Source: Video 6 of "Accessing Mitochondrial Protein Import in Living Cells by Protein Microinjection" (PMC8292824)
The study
The authors microinject purified, fluorescently labelled proteins into living cultured human cells and film where the proteins go, to study protein import into mitochondria in intact cells.

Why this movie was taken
It tests a version of the reporter protein made without a mitochondrial targeting sequence, to validate the set-up and check for artefacts of protein purification and labelling. The cell is a HEK293 cell stably expressing MTS-Dendra2, a fluorescent protein targeted to mitochondria; no drug is mentioned. Left panel: MTS-Dendra2, marking mitochondria (green). Centre: injected SNAP-tag protein labelled with the dye Rho14 (red). Right: merge. Live confocal imaging at 37°C, refocused to the same height above the dish before each image. Filming follows the injection; frames are 2 min apart. The printed clock, read as hours:minutes, runs from 00:00 to 03:18. Scale bar 10 µm.

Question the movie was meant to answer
How is the injected SNAP-tag protein distributed in the cell relative to the mitochondria, and does this change over time?

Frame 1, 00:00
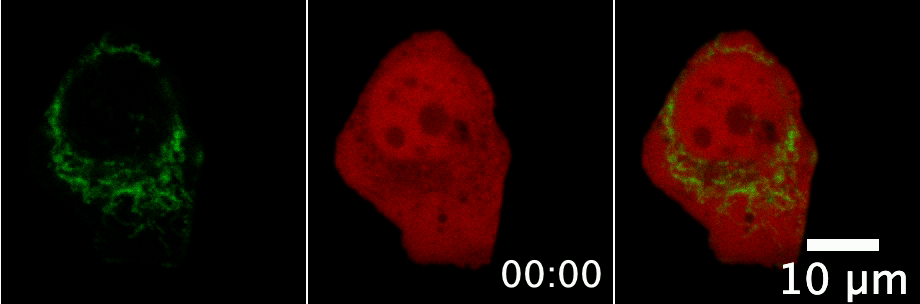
This HEK293 cell makes its own import reporter: MTS-Dendra2 is synthesised in the cytosol, and its targeting sequence, typically an N-terminal helix, is known to lead such proteins through the TOM and TIM23 translocases into the matrix, driven by the inner-membrane potential and matrix Hsp70 [PMC8770809]. The injected SNAP-tag, labelled with Rho14, lacks that address, so the experiment asks whether the protein or its dye reaches or sticks to mitochondria anyway.

At clock 00:00 the SNAP-tag has already spread through cytosol and nucleus. At about 20 kDa it is small enough to diffuse through nuclear pores without an import signal, which probably explains the filled nucleus. The nucleus is about 30% brighter than the cytoplasm. Organelles taking up cytoplasmic volume explain only part of this, because the organelle-poor lobe is dimmer too; a thin lobe that does not fill the optical section, or protein still out of balance after injection, could add to it. Round dark areas inside the nucleus are most likely nucleoli, whose dense interior the protein enters poorly, and small dark spots in the cytoplasm are probably vesicles or vacuoles closed to it.

The mitochondria form a thread-like network that wraps the nucleus and is densest on one side of it. SNAP-tag shows no matching threads; instead its signal dips in this organelle-crowded zone, consistent with exclusion from membrane-bound compartments. So at the start there is no visible mitochondrial accumulation.

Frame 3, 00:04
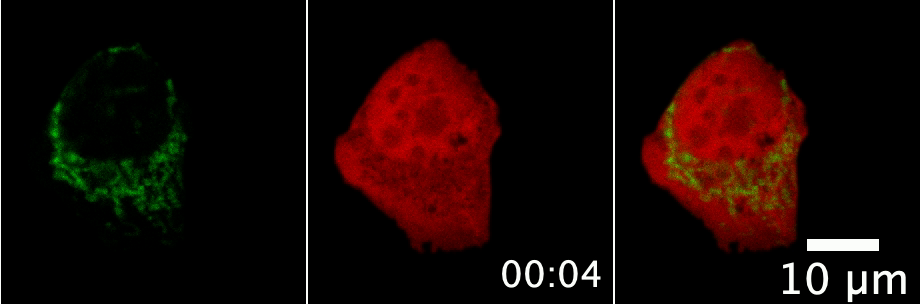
The cell is contracting on most sides while SNAP-tag stays soluble in cytosol and nucleus. Its footprint shrinks by about 17% in four minutes: the margin farthest from the nucleus retreats by roughly 2 µm and becomes notched, the edge around the nucleus moves in by over 1 µm, and one flank turns concave. Actomyosin contraction and loosening adhesions could do this, perhaps as an after-effect of injection, though ordinary edge remodelling or a different optical section would look similar.

SNAP-tag appears somewhat brighter, by about 12% across the cell and most clearly in the nucleus. A rounding, thicker cell could put more protein in the section. The large nucleoli fade and faint Dendra2 streaks appear over the nucleus, so a changed optical plane probably contributes.

The mitochondrial network rearranges and stays crowded beside the nucleus, with fewer strands toward the retreating margin; these may have withdrawn or left the plane. SNAP-tag still traces no mitochondrial threads, so there is no sign of import or sticking. The very dark spots beside the largest nucleolus change shape within minutes, so they are more likely vesicles than nucleoli.

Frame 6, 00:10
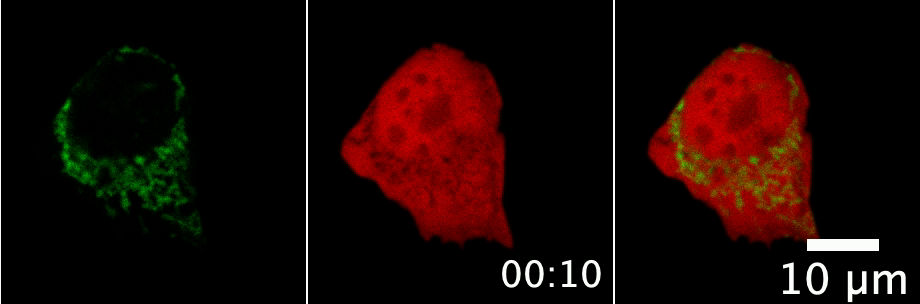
The cell stops simply retreating. Its footprint reaches a minimum at 00:06, about a fifth smaller than at the start, and then recovers slightly as, in the last two minutes of this interval, one corner of the far margin extends 3–4 µm into a pointed projection while the opposite flank becomes more concave. Local actin-driven protrusion could do this, as could tension drawing the edge in around a corner still held by adhesion. A slightly different optical section could also contribute, since the large nucleoli sharpen again and the Dendra2 streaks over the nucleus fade.

Mitochondrial strands now lie in this corner. They may have been carried there along microtubules or with the cytoplasm, or have come into the plane, so the earlier thinning near the margin was not a lasting withdrawal.

SNAP-tag fills the projection too, as expected of a freely diffusing protein, and remains brighter in the nucleus than in the organelle-rich cytoplasm, although the cytoplasm is catching up as the contracted cell presumably thickens. Below the nucleus, its dark gaps coincide with Dendra2 threads, supporting exclusion rather than import or sticking. The dark spot beside the largest nucleolus shrinks and disappears, as a mobile vesicle might.

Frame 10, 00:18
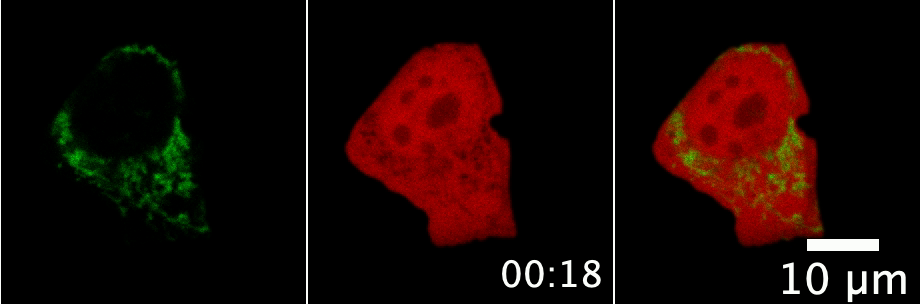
The cell keeps reshaping its cortex. Beside the nucleus, a shallow dent in one flank abruptly becomes a rounded notch about 2 µm deep between 00:14 and 00:16, and it persists at 00:18. Local actomyosin contraction could fold the membrane inward there; a forming membrane cup, or a vacuole opening to the outside, could look the same in a single section. Meanwhile the ragged far margin smooths by 00:14, and the pointed corner ends up as part of a broad, blunt lobe, probably through actin-driven filling between corners held by adhesion.

Mitochondria become denser between the notch and the lower cytoplasm, and sparser beneath the middle of the nucleus. They may be crowded by the indentation or moved along microtubules.

SNAP-tag remains diffuse and highest in the nucleus, but the nuclear excess over cytoplasm has halved since the start, from about 30% to 15%. Protein equilibrating through nuclear pores would do this, as would a contracted, thicker cytoplasm filling more of the section. Gaps in the cytoplasmic signal lie where organelles are dense, including below the notch. The nucleoli look sharper, probably because the section now cuts through them more centrally. After 18 minutes there is still no visible mitochondrial accumulation.

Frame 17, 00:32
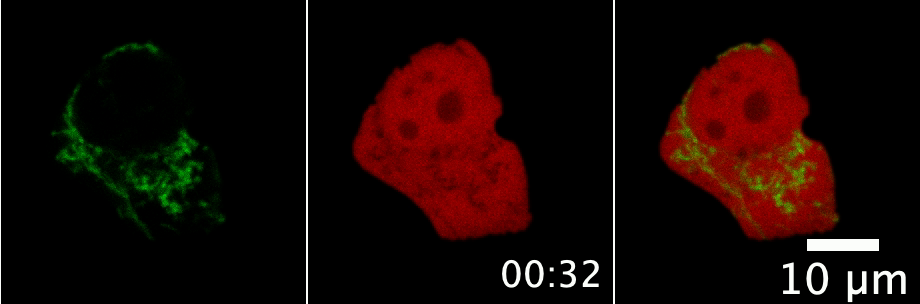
The cell is spreading its cytoplasmic lobe while the cortical notch unfolds. The notch first widens and deepens to more than 3 µm, then opens between 00:30 and 00:32 into a shallower bay as the edge below it bulges outward. It leaves no visible enclosed vacuole, which favours a fold between cortical regions over a cup that seals. Local actin protrusion or pressure-driven flow into a relaxing cortex could drive the bulge. On the opposite flank, the stepped edge straightens by about 00:24, as if drawn taut between adhesions.

Mitochondria line up along that straight flank, where a long thread reaches the far margin by 00:32, perhaps following microtubules. The newly bulged edge holds few of them, and those between nucleus and notch largely leave the section.

SNAP-tag fills the expanded lobe and stays diffuse. Below the nucleus, some of its dark gaps are now worm-like and lie over Dendra2-marked mitochondria, where the signal is on average about 13% below the cytoplasm beside them. That strengthens the case for exclusion: at 32 minutes, there is still no sign of import or sticking.

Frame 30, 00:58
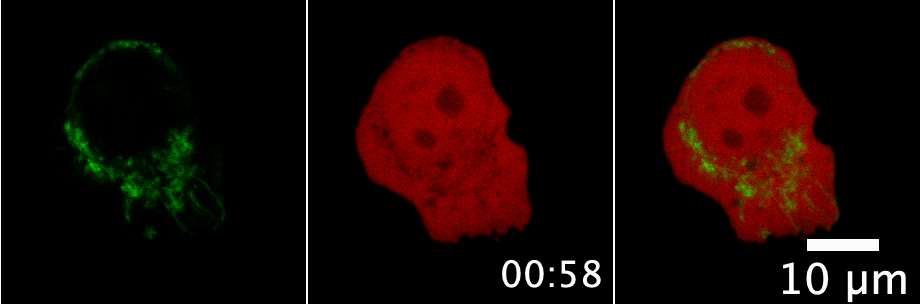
The cell keeps remodelling its lobe and smooths its outline around the nucleus. The edge beside the nucleus stays ragged until about 00:48 and is convex and smooth by 00:52, while the once-straight lower flank steps inward; the footprint grows slightly, so the cell is not simply contracting. Cortical tension or shifting adhesion could do this. The far margin loses a thin tail at its corner around 00:42 and is serrated by 00:58, perhaps where small adhesions hold points of a retracting edge. The notch deepens again to about 3.5 µm by 00:36, then becomes shallower from 00:42 and persists at about 1.5 µm, so the unfolding I described at 00:32 was only temporary.

The long mitochondrial thread along the straight flank breaks up or leaves the section by about 00:36. Mitochondria gather in a band under the nucleus, while thin threads reach into the lobe, some curving into a loop by 00:54. Microtubule transport probably contributes, though threads also cross the optical section.

SNAP-tag remains diffuse and about 15% higher in the nucleus. Its dim arc beside the lower nucleus follows the Dendra2 band, again indicating exclusion. A darker spot below the nucleus from about 00:44 is probably a vesicle. After nearly an hour, no import or sticking is visible.

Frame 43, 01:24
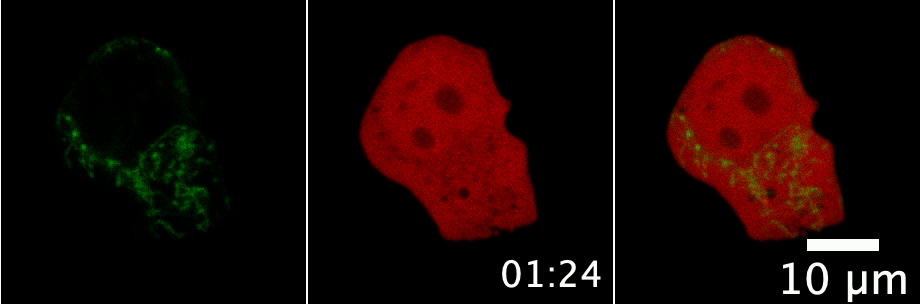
The cell is redistributing its mitochondria from the tight band beneath the nucleus into the cytoplasmic lobe. Threads spread out there from about 01:12, and by 01:24 short, curved mitochondria occupy much of the lobe, while the rim around the nucleus looks thinner and dimmer. Microtubule motors probably contribute, and fission could shorten the threads, but one optical section cannot tell broken threads from threads leaving the plane.

The cortex settles only partly. The serrated far margin smooths by about 01:20, perhaps as actin fills between adhesion points, then shows small nicks again at 01:24. The notch shallows to about 1 µm at 01:02, deepens to nearly 2 µm by 01:12 and persists, so this site of the cortex varies in depth without fully straightening.

A round dark body just over 1 µm wide that excludes SNAP-tag and lacks Dendra2 is present in most frames, dropping out only briefly around 01:06, 01:12 and 01:20. It lies below the nucleus at first and several micrometres farther into the lobe by 01:16, moving back and forth after that, as one vesicle or vacuole carried through the cytoplasm would; several similar ones passing the section could look the same.

SNAP-tag stays diffuse, including where mitochondria have newly spread, so there is still no visible import or sticking.

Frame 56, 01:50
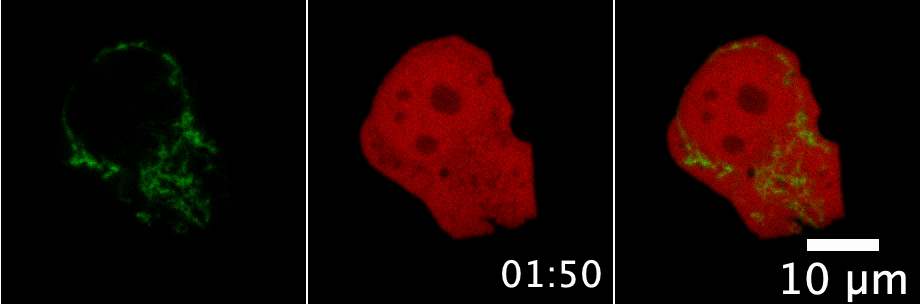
The cell is splitting its mitochondria into two groups: one tucked against the nucleus on the straighter flank, the other in the lobe. The band joining them beneath the nucleus thins from about 01:32, and a gap is clear from 01:42 to 01:50. Meanwhile, more mitochondria gather between nucleus and notch, so the earlier shift into the lobe was not a steady one-way flow. Microtubule motors probably contribute, but connecting threads may simply lie outside this section.

The cortex keeps folding at its preferred sites. The notch persists and has a sharper lower shoulder by 01:50. The far margin smooths by 01:28, is nicked again at 01:36, and has a cleft 1–2 µm deep at 01:50, probably through local retraction between adhesions.

SNAP-tag remains diffuse through nucleus and cytoplasm. It dims where Dendra2 marks the flank cluster, most clearly at 01:42, consistent with exclusion. After 110 minutes, no import or sticking is visible.

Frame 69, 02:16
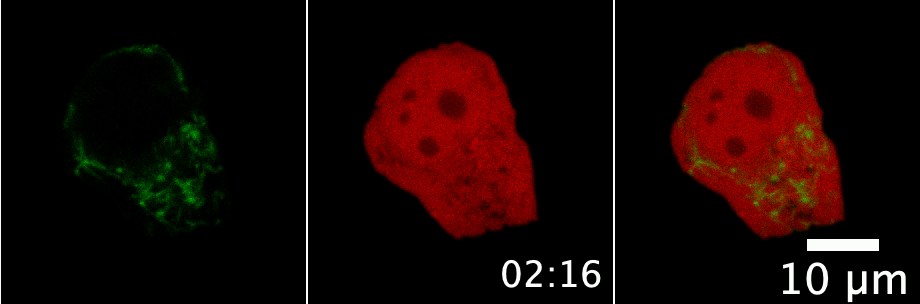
The cell reconnects its mitochondrial population in this section. The gap beneath the nucleus persists until about 01:58, fills by 02:04, and becomes a continuous Dendra2 band by 02:08. The flank cluster thins by 02:16 while the lobe stays crowded. Microtubule transport or fusion could do this, but the linking threads may simply have re-entered the plane, so the two groups I described at 01:50 were not lastingly separate.

The cortex relaxes unevenly: the far cleft closes by 01:58, a ragged cleft briefly reopens at 02:06 and closes by 02:08, and the notch, still about 1.5 µm deep at 02:06, flattens to a shallow dent by 02:14.

SNAP-tag remains mostly diffuse and dims along the new band, supporting exclusion. From about 01:56, though, a few brighter specks come and go in the cytoplasm between nucleus and notch, stand out at 02:04, and from 02:12 stay visible from frame to frame. They do not trace Dendra2 threads, so I would guess small aggregates or protein or dye in endosomes or lysosomes rather than import. A dark, patchy area near the far margin appears by about 02:00 and covers more than 10 µm² in many later frames; it only partly contains Dendra2, so vesicles or other organelles probably contribute.

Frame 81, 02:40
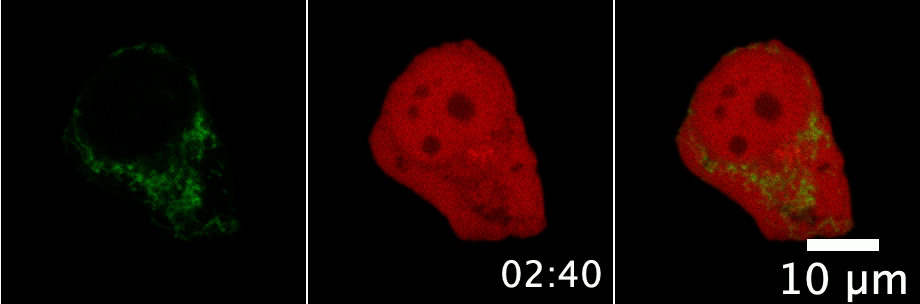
The cell holds its SNAP-tag-positive specks as one cluster beside the nucleus. The specks I described at 02:16 form a recognisable group by 02:20, fluctuate from frame to frame, are brightest around 02:34, and are still there at 02:40 as a short row of spots. The cluster sits in a pocket poor in Dendra2, between the mitochondria on the notch flank and the band beneath the nucleus, which argues against import. Its juxtanuclear position would suit lysosomes or recycling endosomes drawn toward the centrosome by dynein, or small aggregates collected there; without another marker these cannot be separated. Most of the protein remains diffuse in nucleus and cytosol.

The mitochondrial band stays continuous and thickens into a compact arc, so the reconnection seen at 02:08 persists. SNAP-tag still dims along mitochondria, but only by about 7%, roughly half the dip of the first half hour. Thinner mitochondria in the section, or a little protein or dye on or in them, could both soften it. The dark patch near the far margin fluctuates around 9–15 µm² without clear growth and only partly overlaps Dendra2, so vesicles or other organelles probably contribute.

The cortex smooths along the far margin by 02:24, while the notch flank becomes finely scalloped, probably through local contraction.

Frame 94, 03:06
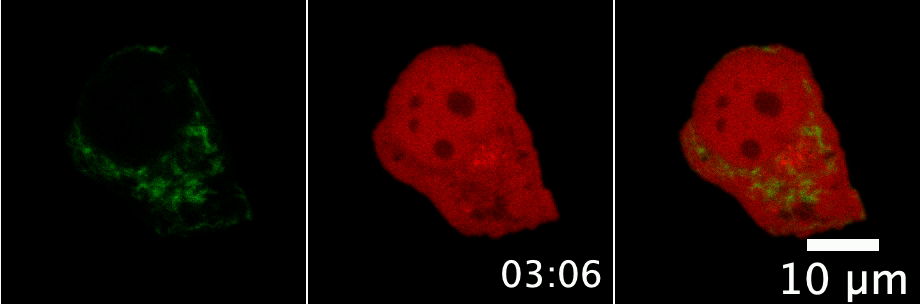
The cell keeps its SNAP-tag-positive cluster beside the nucleus, and the cluster becomes brighter while its parts rearrange within minutes. It loosens into streaks at 02:44, tightens into a few bright spots at 02:52, then becomes an elongated, curved patch by 03:02; through these fluctuations its brightest spots stand out from the surrounding cytoplasm by about a third more than they did before 02:40. Such mobility fits moving endosomes or lysosomes gradually taking up protein or dye; the streaks also make a Golgi-associated pool possible, and small aggregates are not excluded. Dendra2-marked mitochondria surround the cluster rather than trace it, so import remains unsupported. Most SNAP-tag is still diffuse in nucleus and cytosol.

The lobe corner on the notch flank draws out into a point by 02:48 and broadens into a projection by 02:54, with a step above it, probably through local actin protrusion or retraction around an adhered corner. Thin mitochondria line the lobe margin, while the main mass lies nearer the nucleus. The dark patch near the far margin now falls largely in the gap between them, favouring vesicles or other organelles there over mitochondria.

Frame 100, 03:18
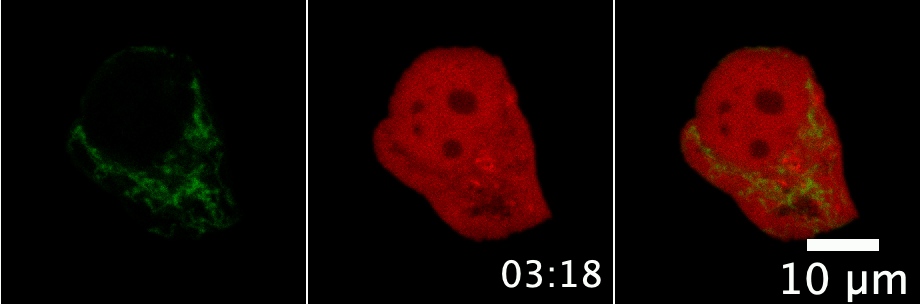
The cell's SNAP-tag-positive pool is brightening and spreading beyond the cluster beside the nucleus. The cluster is broad and granular at 03:08 and narrows into short streaks by 03:14. At 03:16 separate spots appear toward the lobe, and by 03:18 the remaining patch curls around a dimmer centre, with other spots lower down and near the notch flank; the spots are then the brightest of the movie. Moving endosomes or lysosomes fit this best; the curl could be an enlarged vesicle or several small ones side by side. Small aggregates or a Golgi-associated pool remain possible.

The stepped corner smooths by 03:08, leaving a gently concave flank, probably drawn taut between adhesions. Mitochondria extend from the main mass toward the lobe margin, partly bridging the earlier gap, while the dark patch persists.

None of the specks traces Dendra2 threads, and most SNAP-tag is still diffuse in nucleus and cytosol. Over 198 minutes, then, protein without a targeting sequence never becomes brighter in mitochondria than around them. The dip over them has weakened, from about 13% in the first half hour to about 7%, so slight late uptake or sticking cannot be excluded, though mitochondria thinner than the section would look the same. The clear late change is this apparently non-mitochondrial punctate pool.

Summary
This HEK293 cell builds MTS-Dendra2 whose targeting sequence directs it into mitochondria; such import is known to use TOM, TIM23 and the inner-membrane potential [PMC8770809]. The injected SNAP-tag lacks that address. By 00:00 it has spread through cytosol and nucleus, probably by diffusing through nuclear pores, leaving dark nucleoli and dimmer organelle-rich cytoplasm. The nucleus starts about 30% brighter than cytoplasm and only about 15% brighter by 00:18, through pore exchange, cell thickening or both; it stays 10–20% brighter afterwards. Most of the protein stays diffuse until 03:18.

The cell contracts first, losing about a fifth of its footprint by 00:06, then holds a nearly steady size. A notch beside the nucleus appears by 00:16, reaches about 3.5 µm, varies in depth and flattens by 02:14, probably through local actomyosin tension. The mitochondria keep rearranging: beneath the nucleus early on, spread through the lobe by 01:24, in two apparent groups around 01:50, joined by a continuous band from 02:08. Microtubule motors probably move them, though threads also enter and leave the optical section.

From about 01:56, faint SNAP-tag specks appear. They persist from 02:12, cluster beside the nucleus by 02:20, brighten, and spread toward the lobe by 03:18. The cell remains attached throughout, without obvious blebbing or lasting mitochondrial fragmentation.

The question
SNAP-tag without a targeting sequence fills cytosol and nucleus and is never brighter in mitochondria than around them. Its signal dips by about 13% over Dendra2-marked threads at 00:16–00:32, which supports exclusion, and still dips, by about 7%, at the end. In the companion movie of the targeted MTS-SNAP-tag in the same cell line (Video 5), the protein instead traces mitochondrial threads clearly within an hour, so import would have been visible here. The main change is late: bright puncta from about 01:56, conspicuous at 02:34 and brightest at 03:18, which do not trace Dendra2 threads.

The movie answers clearly for this cell that there is no obvious import or sticking. It answers only partly beyond that: bright cytosolic protein could hide slight import, the weakening of the dip is unexplained, the puncta are unidentified, and this is one cell in one section.

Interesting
1. SNAP-tag gathers into mobile juxtanuclear puncta after about two hours and they brighten to the end. They could be endosomes or lysosomes holding protein or freed dye, autophagic cargo, or aggregates. Non-mitochondrial dots also appear with the targeted protein in the companion movie under CCCP (Video 7), so they are not peculiar to the untargeted protein. I am confident they are real and not mitochondrial threads, but unsure what they are. Test with LAMP1, LC3 and Golgi markers, bafilomycin, and injection of dye alone.

2. The dip in SNAP-tag over mitochondria halves between the first half hour and about 02:20. Fading Dendra2 does not account for it, since added fading hardly changes the measured dip. Slow uptake or dye sticking, or thinner mitochondria in the section, could. My confidence is high in the change and low in the cause. Test with z-stacks, washing out cytosolic protein by permeabilising the plasma membrane, and an injected inert protein of similar size.

3. Dark material that excludes SNAP-tag appears near the far margin by about 02:00 and then covers roughly 9–15 µm², only partly overlapping Dendra2. It could be vacuoles or macropinosomes formed after injection stress, or crowded mitochondria and other organelles. My confidence is low, because the section shifts. Test with z-stacks, a fluid-phase dextran, lysosomal markers and buffer-injected controls.

